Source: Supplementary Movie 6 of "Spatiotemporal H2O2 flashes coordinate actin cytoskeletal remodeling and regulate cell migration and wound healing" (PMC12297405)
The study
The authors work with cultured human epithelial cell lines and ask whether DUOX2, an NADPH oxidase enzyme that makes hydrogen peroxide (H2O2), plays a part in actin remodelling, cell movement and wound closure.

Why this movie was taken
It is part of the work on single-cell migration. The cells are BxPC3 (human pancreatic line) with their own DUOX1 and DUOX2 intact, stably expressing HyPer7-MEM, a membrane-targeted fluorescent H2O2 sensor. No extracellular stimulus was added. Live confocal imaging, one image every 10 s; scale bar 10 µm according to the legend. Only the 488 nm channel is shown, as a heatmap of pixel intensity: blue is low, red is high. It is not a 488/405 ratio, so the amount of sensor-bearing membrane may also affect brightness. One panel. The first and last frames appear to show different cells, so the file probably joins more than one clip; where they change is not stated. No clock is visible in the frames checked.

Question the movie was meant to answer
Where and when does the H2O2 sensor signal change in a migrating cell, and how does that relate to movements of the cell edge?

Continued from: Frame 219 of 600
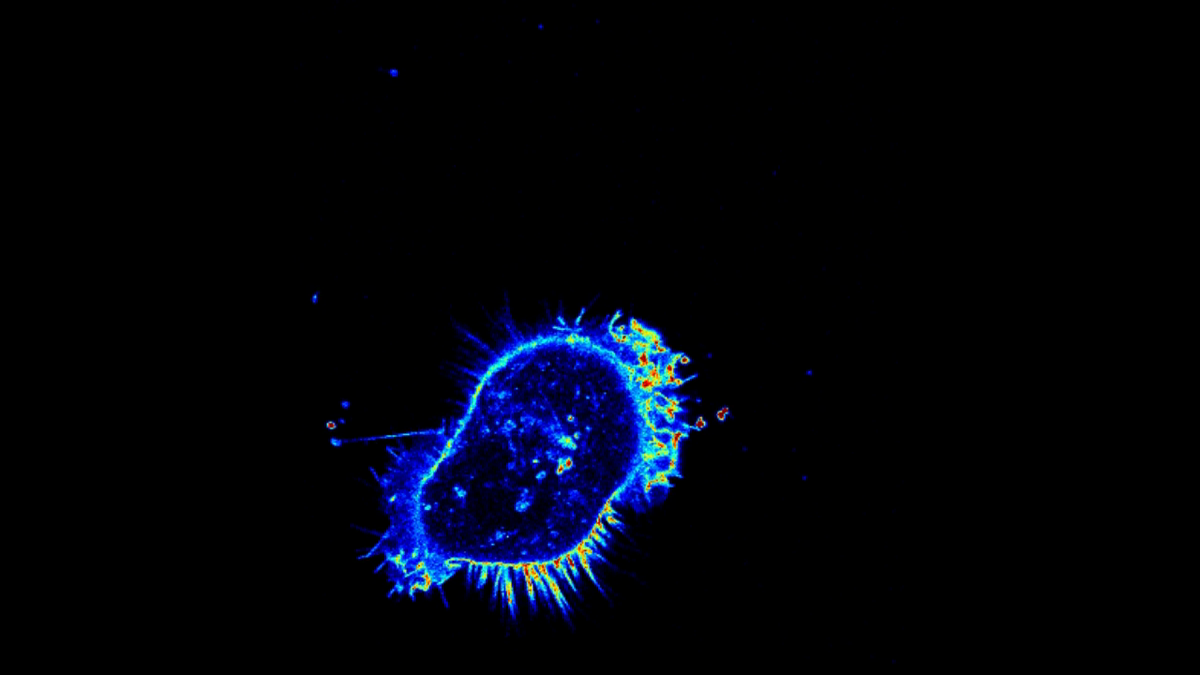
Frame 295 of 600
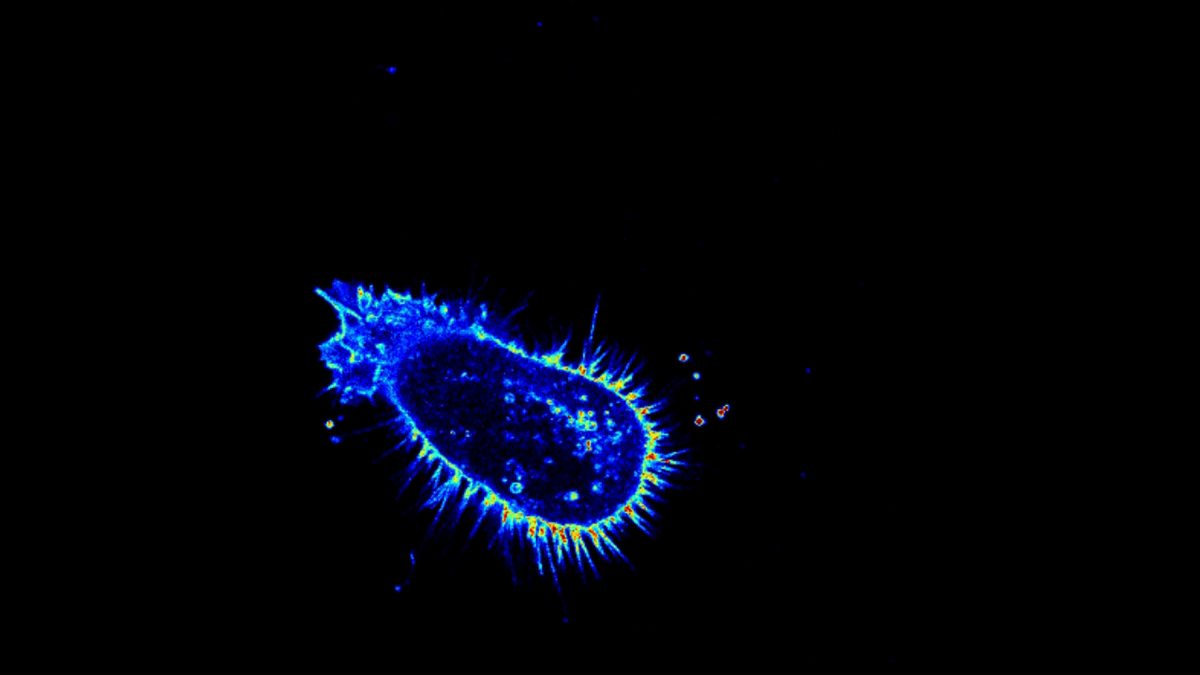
The second cell resolves its two-front contest: one protrusion zone dies out and the other becomes its only lamella. Both first travel the same way around the perimeter. The ruffles on one flank slide toward the old rear, shrink to a bright cluster and vanish, while the opposing sheet's activity shifts along its margin, gathers into compact folds, then fans out and lengthens. This sideways travel suggests a propagating actin or Rac wave, as described in other cells. The body narrows into a tapered shape, and retraction fibres come to line its rear and flanks, consistent with myosin contraction outside the front. The lamella advances ahead of the body, whose rear draws in only slightly.

Sensor signal is stronger while the winning front is compact and ruffled, then mostly moderate as it extends. By the end, the brightest membrane is at the rear fibre bases, including a margin that was dim after its ruffles left. Signal strength therefore does not identify the leading edge; membrane bunching or local H2O2 could explain it.

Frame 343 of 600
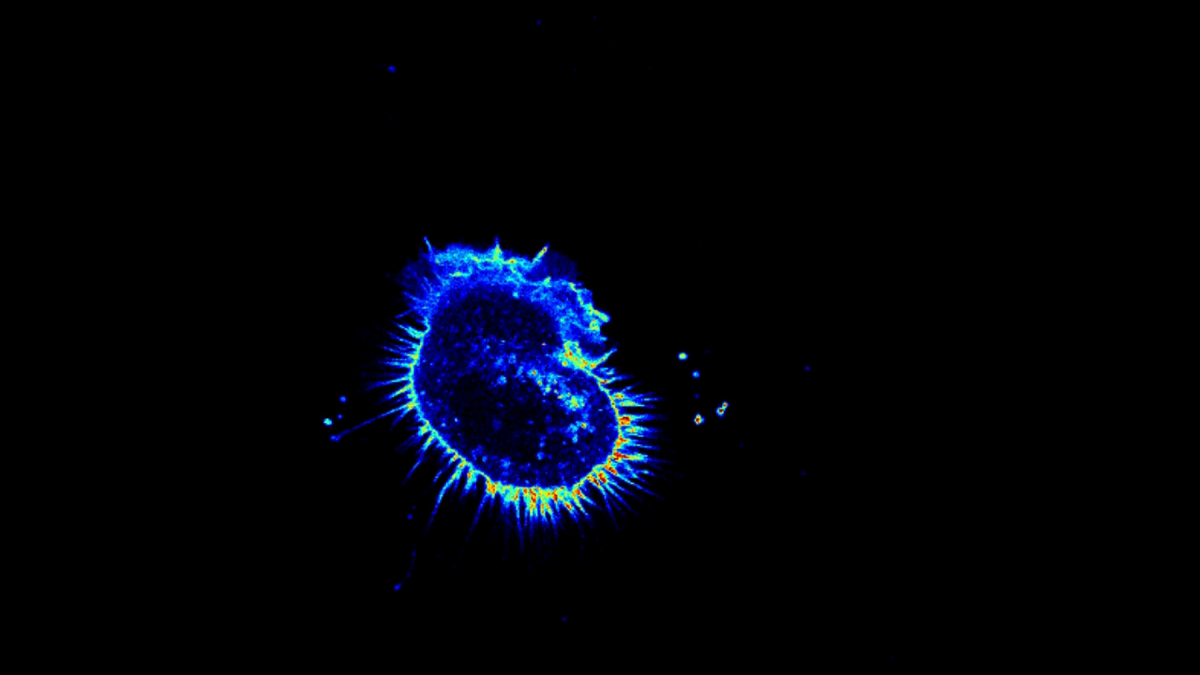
The second cell abandons the lamella that had won and turns sideways, building a new front on the adjacent flank. The old lamella shortens into a compact, brighter cluster of folds, then disappears, leaving a smooth margin with thin fibres. Before that collapse finishes, a small bright lobe emerges near the old lamella's flank end and spreads in both directions into a broad ruffled crescent. Rac and actin assembly have probably shifted site as myosin pulled in the losing front. The body then follows: its rear draws forward and its long axis shortens. One fibre stays fixed at its far tip while the margin recedes, as expected of a retraction fibre.

An intense spot appears on the margin beside the future lobe, so brightening precedes protrusion here, compatible with H2O2 priming but also with stored membrane. Later, dim sheets extend beyond bright folds or brighten after spreading. The retracting front brightens as it compacts, which suits membrane crowding, and rear fibre bases remain brightest.

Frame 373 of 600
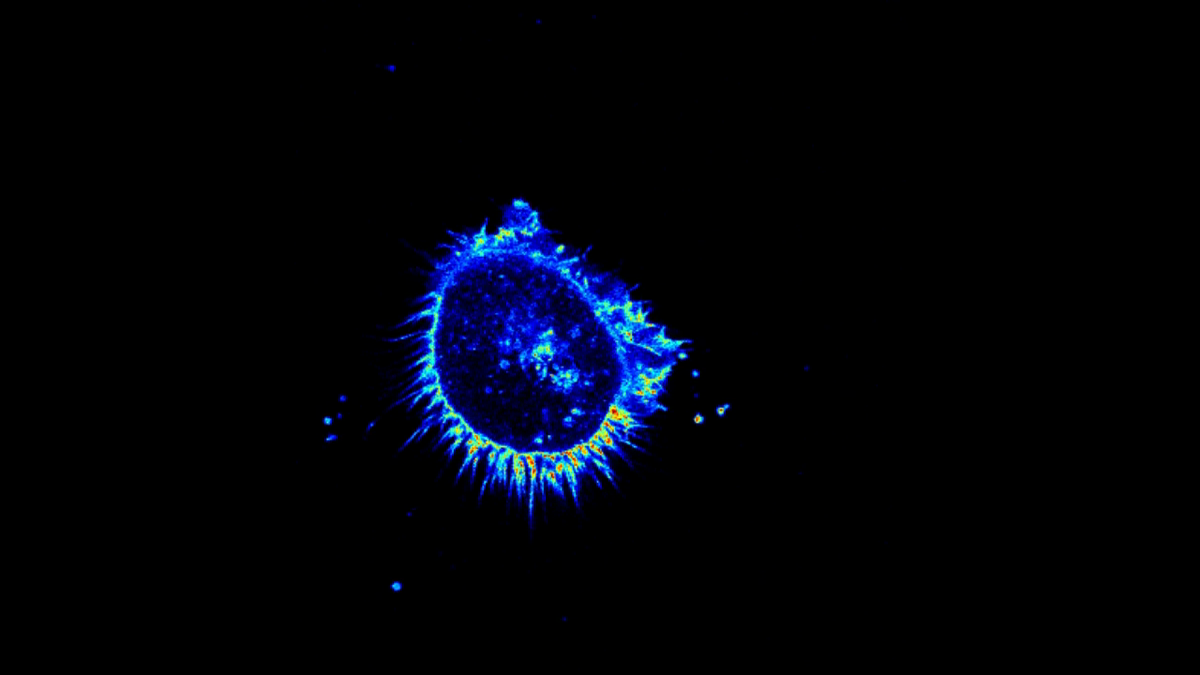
The second cell splits its single broad front into two separate lobes while its body moves up behind them. The ruffled crescent thins in the middle and withdraws at one end, exposing fibres. One remnant shrinks to a narrow tip lobe, while the other slides along the flank toward the rear and pushes out as a folded sheet. This repeats the perimeter travel seen earlier, supporting a propagating Rac and actin wave. The flank's indentation fills in, and the rear draws forward about as far as the body's front boundary advances, leaving a rounder body, probably through myosin contraction.

An intense sensor spot sits at the flank ruffle's rearward end, appearing at successive positions, sometimes just ahead of the spreading sheet. H2O2 priming or membrane gathering at the wave's edge would both fit. The receding rear remains brightest.

Two long retraction fibres lose their visible link to the cell. The far tip of one remains as a rounder, brighter body, so at least some outside bodies are probably shed membrane, and this brightening may be recoil of fibre membrane.

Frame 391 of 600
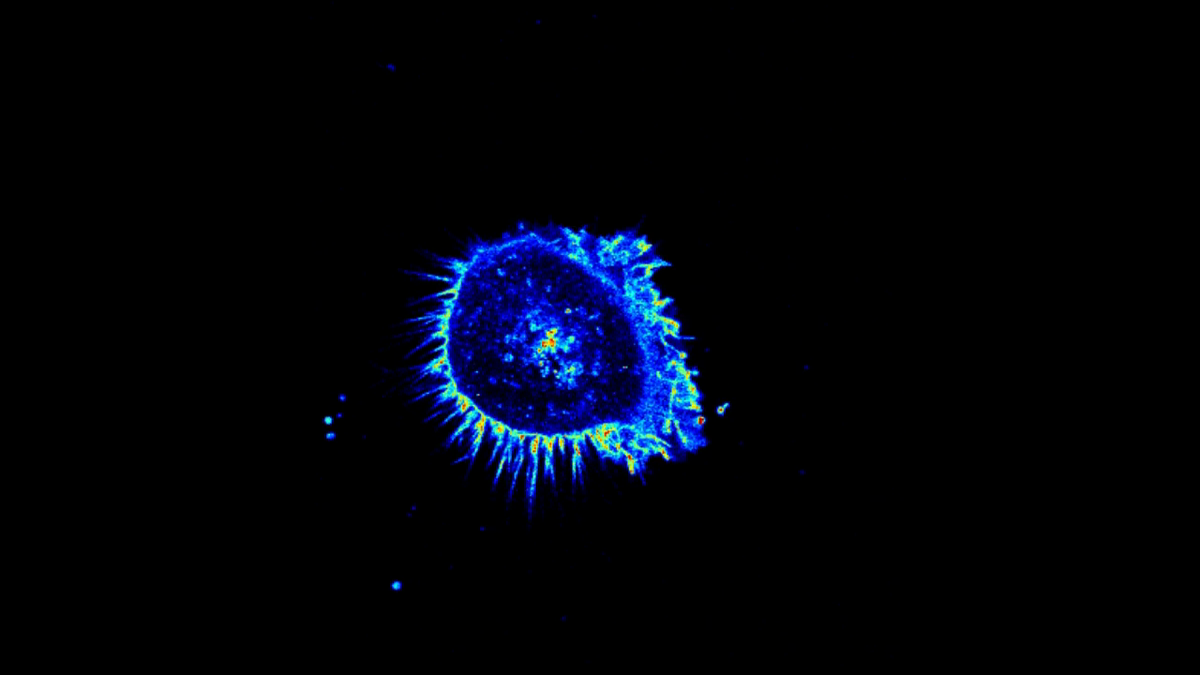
The second cell undoes the split and joins its two lobes into one lamella along the whole flank, opposite most of its retraction fibres. The tip lobe shrinks as a thin sheet fills the gap from its base toward the flank ruffles, while the flank lobe spreads outward and further rearward. Rac and Arp2/3 activity has probably merged into one broad zone. The body moves toward this front and its rear margin draws in, so protrusion and contraction are now aligned. The advancing edge passes the sites of two small outside bodies and reaches a third, so the cell is probably crawling over material left there earlier.

The two ends differ in sensor timing. The gap-filling sheet spreads dim, then its rim brightens and breaks into folds. At the rearward end, an intense patch strengthens first, then fades as a sheet pushes past it. H2O2 priming could explain the second order but not the first; folding and unfolding of membrane could explain both.

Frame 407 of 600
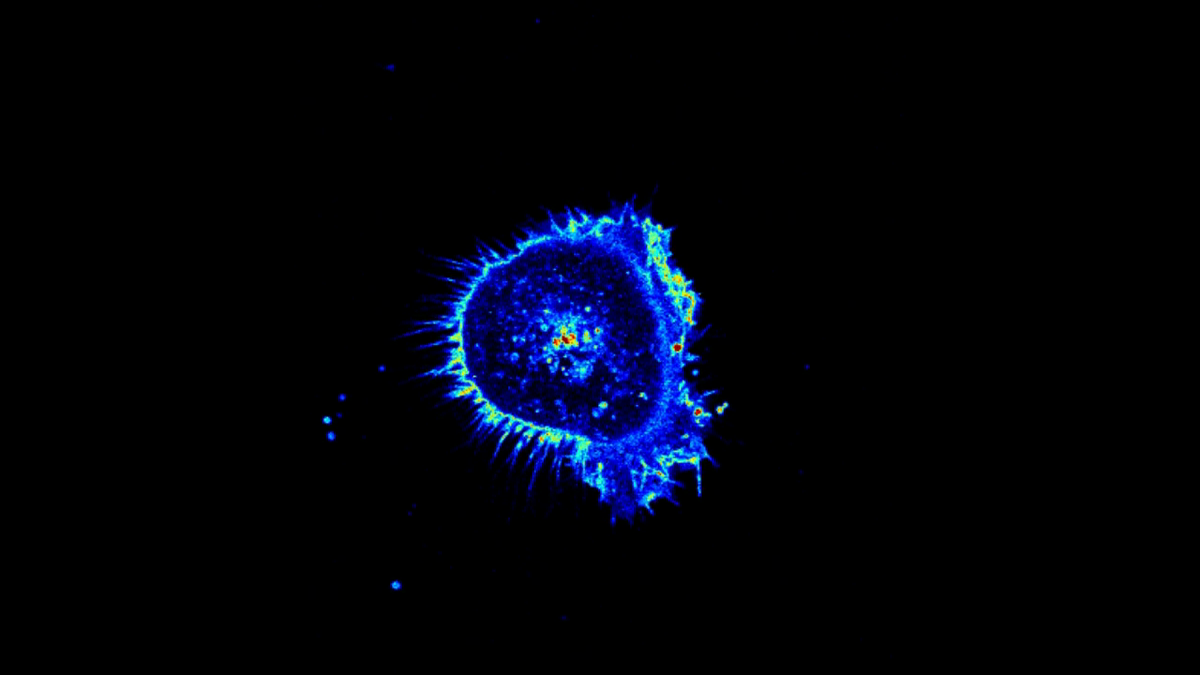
The second cell breaks up its newly merged lamella: the middle of the front withdraws while lobes persist at both ends, and the body still moves forward. The middle ruffles shrink to thin spikes and a narrow skirt. One lobe slides toward the old rear and pushes a sheet out where retraction fibres stood, so actin assembly again seems to travel around the perimeter. The rear margin and the body's front boundary advance by similar amounts, suggesting that traction and myosin contraction keep the body moving even though the front is divided.

In both lobes, a dim sheet spreads first. One rim then thickens into a bright folded band; the rearward lobe extends past its bright folds with a dim tip. Neither clearly needs an H2O2 rise beforehand. Two intense spots mark the sites of outside bodies that the lamella has reached. They brighten strongly under or against it, then shift slightly toward the body as the edge withdraws, while a neighbouring body beyond the edge stays unchanged. The cell is therefore probably wrapping or gripping old material; stacked membrane or local oxidation could brighten it, and neither spot guides protrusion.

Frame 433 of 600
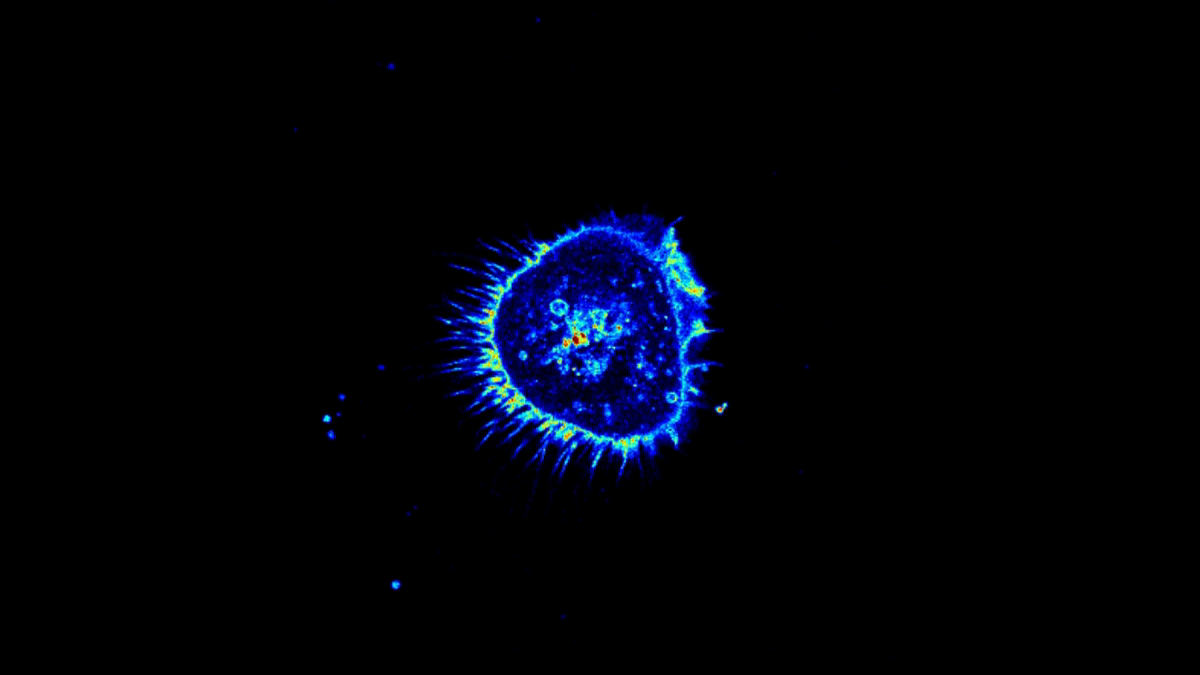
The second cell nearly loses its front, then starts a new one at the same end. Both lobes withdraw: the forward ruffles compact into a bright cluster and fade, while the rearward lobe shrinks back, leaving a margin lined by retraction fibres. For a short time almost no lamella remains, yet the rear keeps drawing in, farther than the body's front boundary advances, so the cell rounds up. Contraction therefore seems to outlast protrusion, probably because Rac-driven actin assembly lapsed while myosin stayed active. A straight, bright ridge then rises beside a dim sheet and broadens into a folded lobe; it is bright when first seen, so H2O2 priming and simple folding cannot be separated.

The two intense spots at the sites of outside bodies leave the edge with the retreating lamella: one dims early, and the other is carried toward the body before fading. The untouched body beyond them stays in place, so the cell probably removed material it had gripped. A clear ring then appears just inside the nearby margin, perhaps a vesicle formed by uptake, but closure and the link to the spot are not seen. A loop on the collapsing lobe also disappears, and a larger ring forms among the central vesicles, probably a macropinosome.

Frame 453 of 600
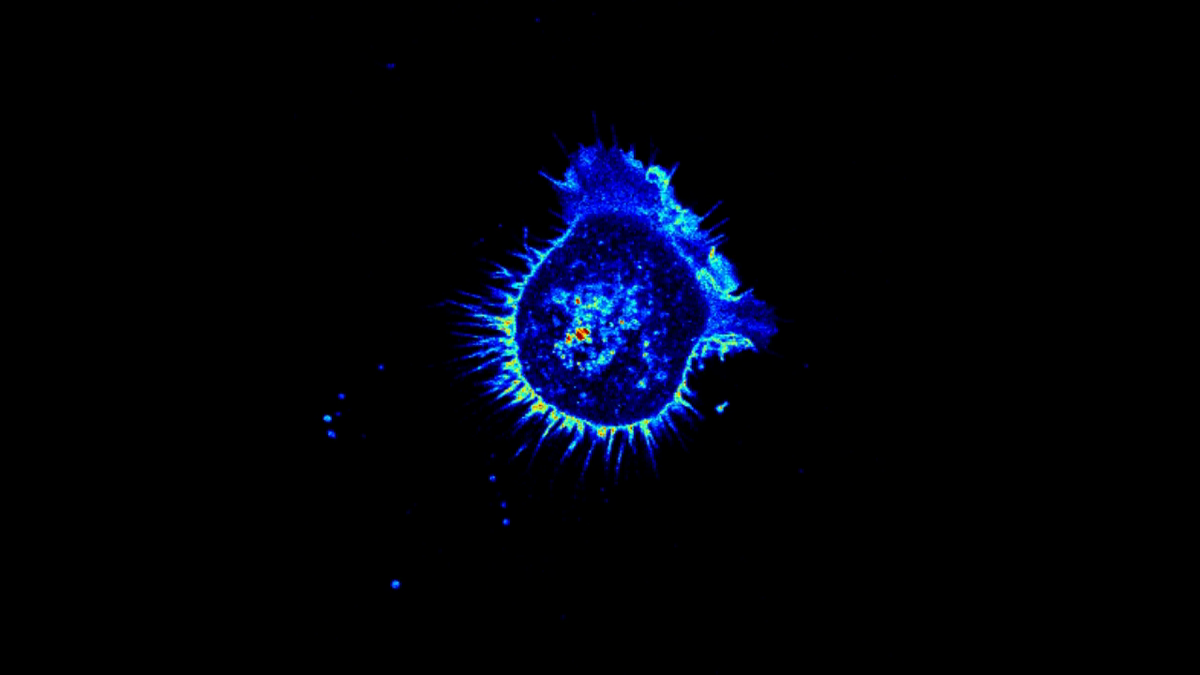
The second cell rebuilds its front and resumes crawling, with protrusion now leading. A dim sheet at the forward end widens into a broad lamella, while the bright ridge beside it breaks into two folded clusters. A second dim lobe then pushes out next to the more rearward cluster. The body's front boundary advances about twice as far as the rear margin, so the body lengthens slightly, and the flank behind the second lobe draws in, leaving fibres. Rac-driven actin assembly has probably restarted in two neighbouring zones while myosin pulls up the rest more slowly.

Both sheets grow with weak sensor signal. The second lobe's rearward rim brightens only after it has extended, and the forward lamella gains a curled bright rim late. Sheet advance therefore needs no visible rise at its own edge, although H2O2 from the adjacent folds could still act there.

The large internal ring shrinks and is lost among the perinuclear vesicles, consistent with macropinosome maturation or movement out of focus. Small bodies appear one after another near former rear fibre tips, probably shed fibre membrane.

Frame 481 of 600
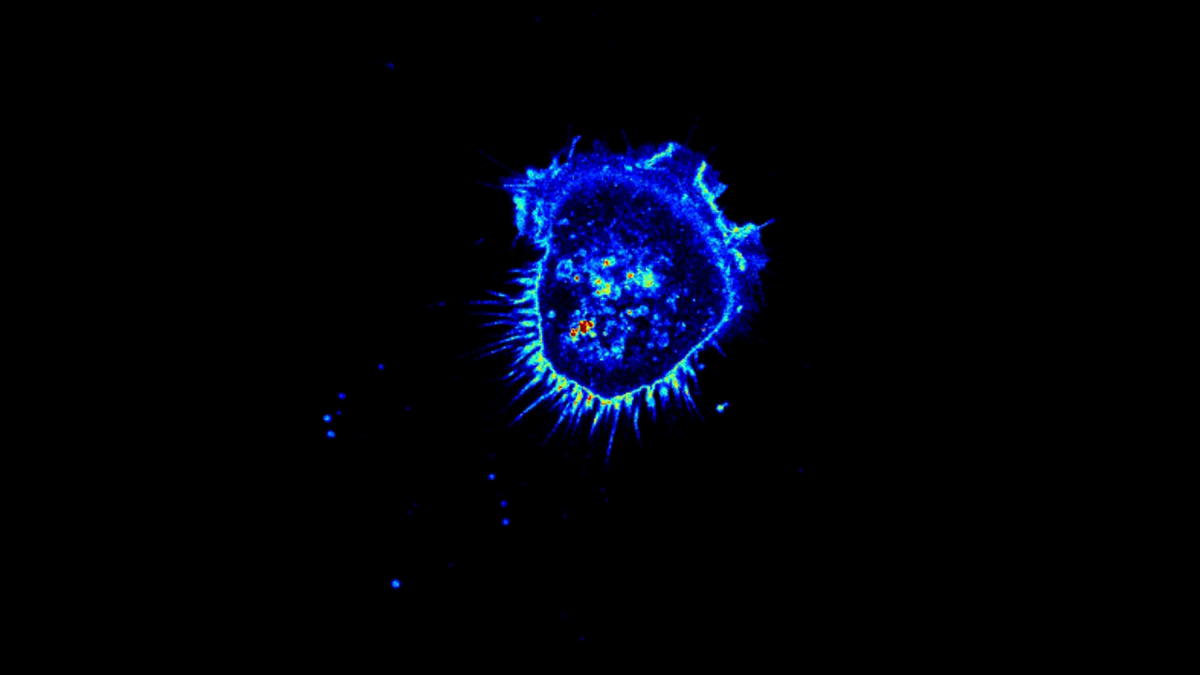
The second cell merges its two protrusion zones into one lamella wrapping the front of the body and crawls into it. The rear margin and the body's front boundary advance by nearly equal amounts, while the lamella's outer edge gains little, so the forward part narrows as the body catches up. The more rearward lobe collapses to a thin skirt, while ruffling spreads from the opposite front corner onto the shoulder where retraction fibres stood. Rac and actin assembly have probably shifted sideways, with myosin drawing up the rear, which becomes more pointed and keeps its bright fibre bases.

At that corner, a bright fold appears before the shoulder lobe spreads, as H2O2 priming or unfolding membrane could produce. Across the front, however, a dim sheet fills in first and sharp ridges rise later. Ruffles on the other flank briefly curl into loops, possibly macropinocytic cups, without visible closure.

Clear vesicle rings emerge inside, probably endosomes or macropinosomes. The brightest cluster hardly follows the body, so it ends closer to the rear.

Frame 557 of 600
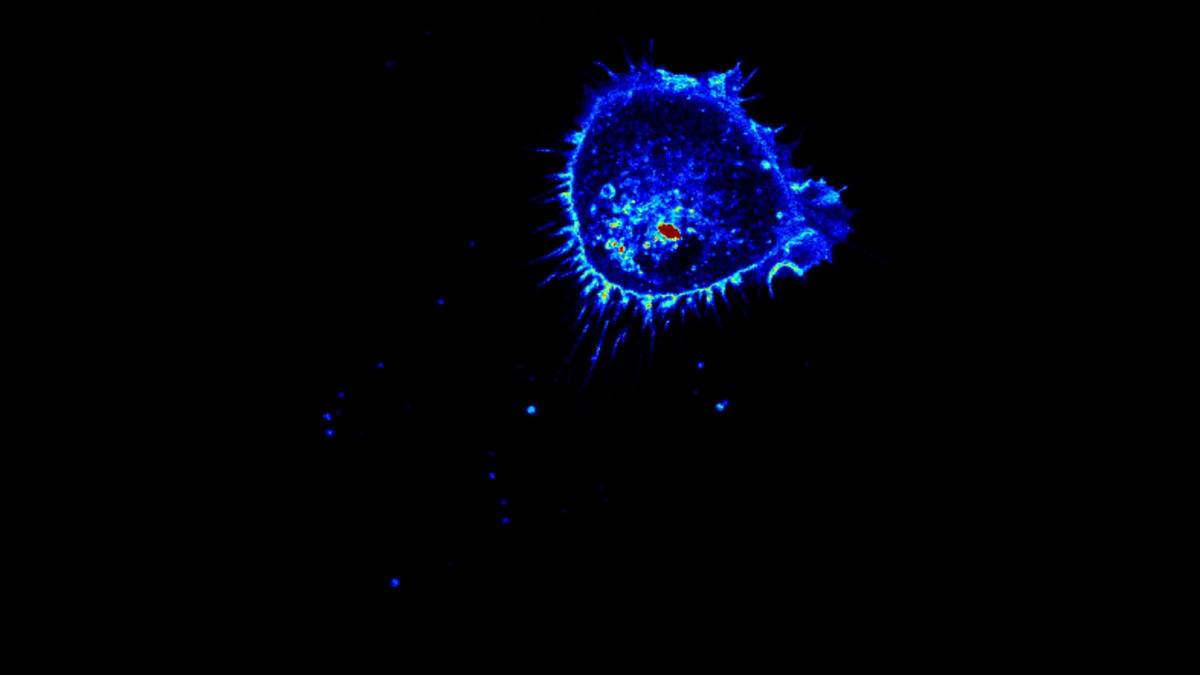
The second cell makes one of its strongest forward moves, then starts to turn. It first withdraws both side lobes and confines protrusion to a narrow cap, which widens into a ruffled front and wraps onto both shoulders. The rear and the body's front boundary both advance about half a body length, so the body keeps its length and traction and myosin contraction are probably well coupled. The front's outer edge then stalls and thins to a skirt as a new lobe pushes from one flank, suggesting Rac and actin assembly have shifted sideways again.

Sensor-bright ruffles accompany the sustained advance. At the flank, a dim sheet comes first, shrinks into a bright band, then a dimmer lobe extends beyond it. H2O2 could prime this second push, but refolded membrane fits too.

A bright body appears where rear fibres stood, probably shed membrane. Inside, one vesicle cluster fades while another becomes a compact, intense body within about two minutes and stays so; endosome clustering, local oxidation or focus could explain this, and no fusion is visible.

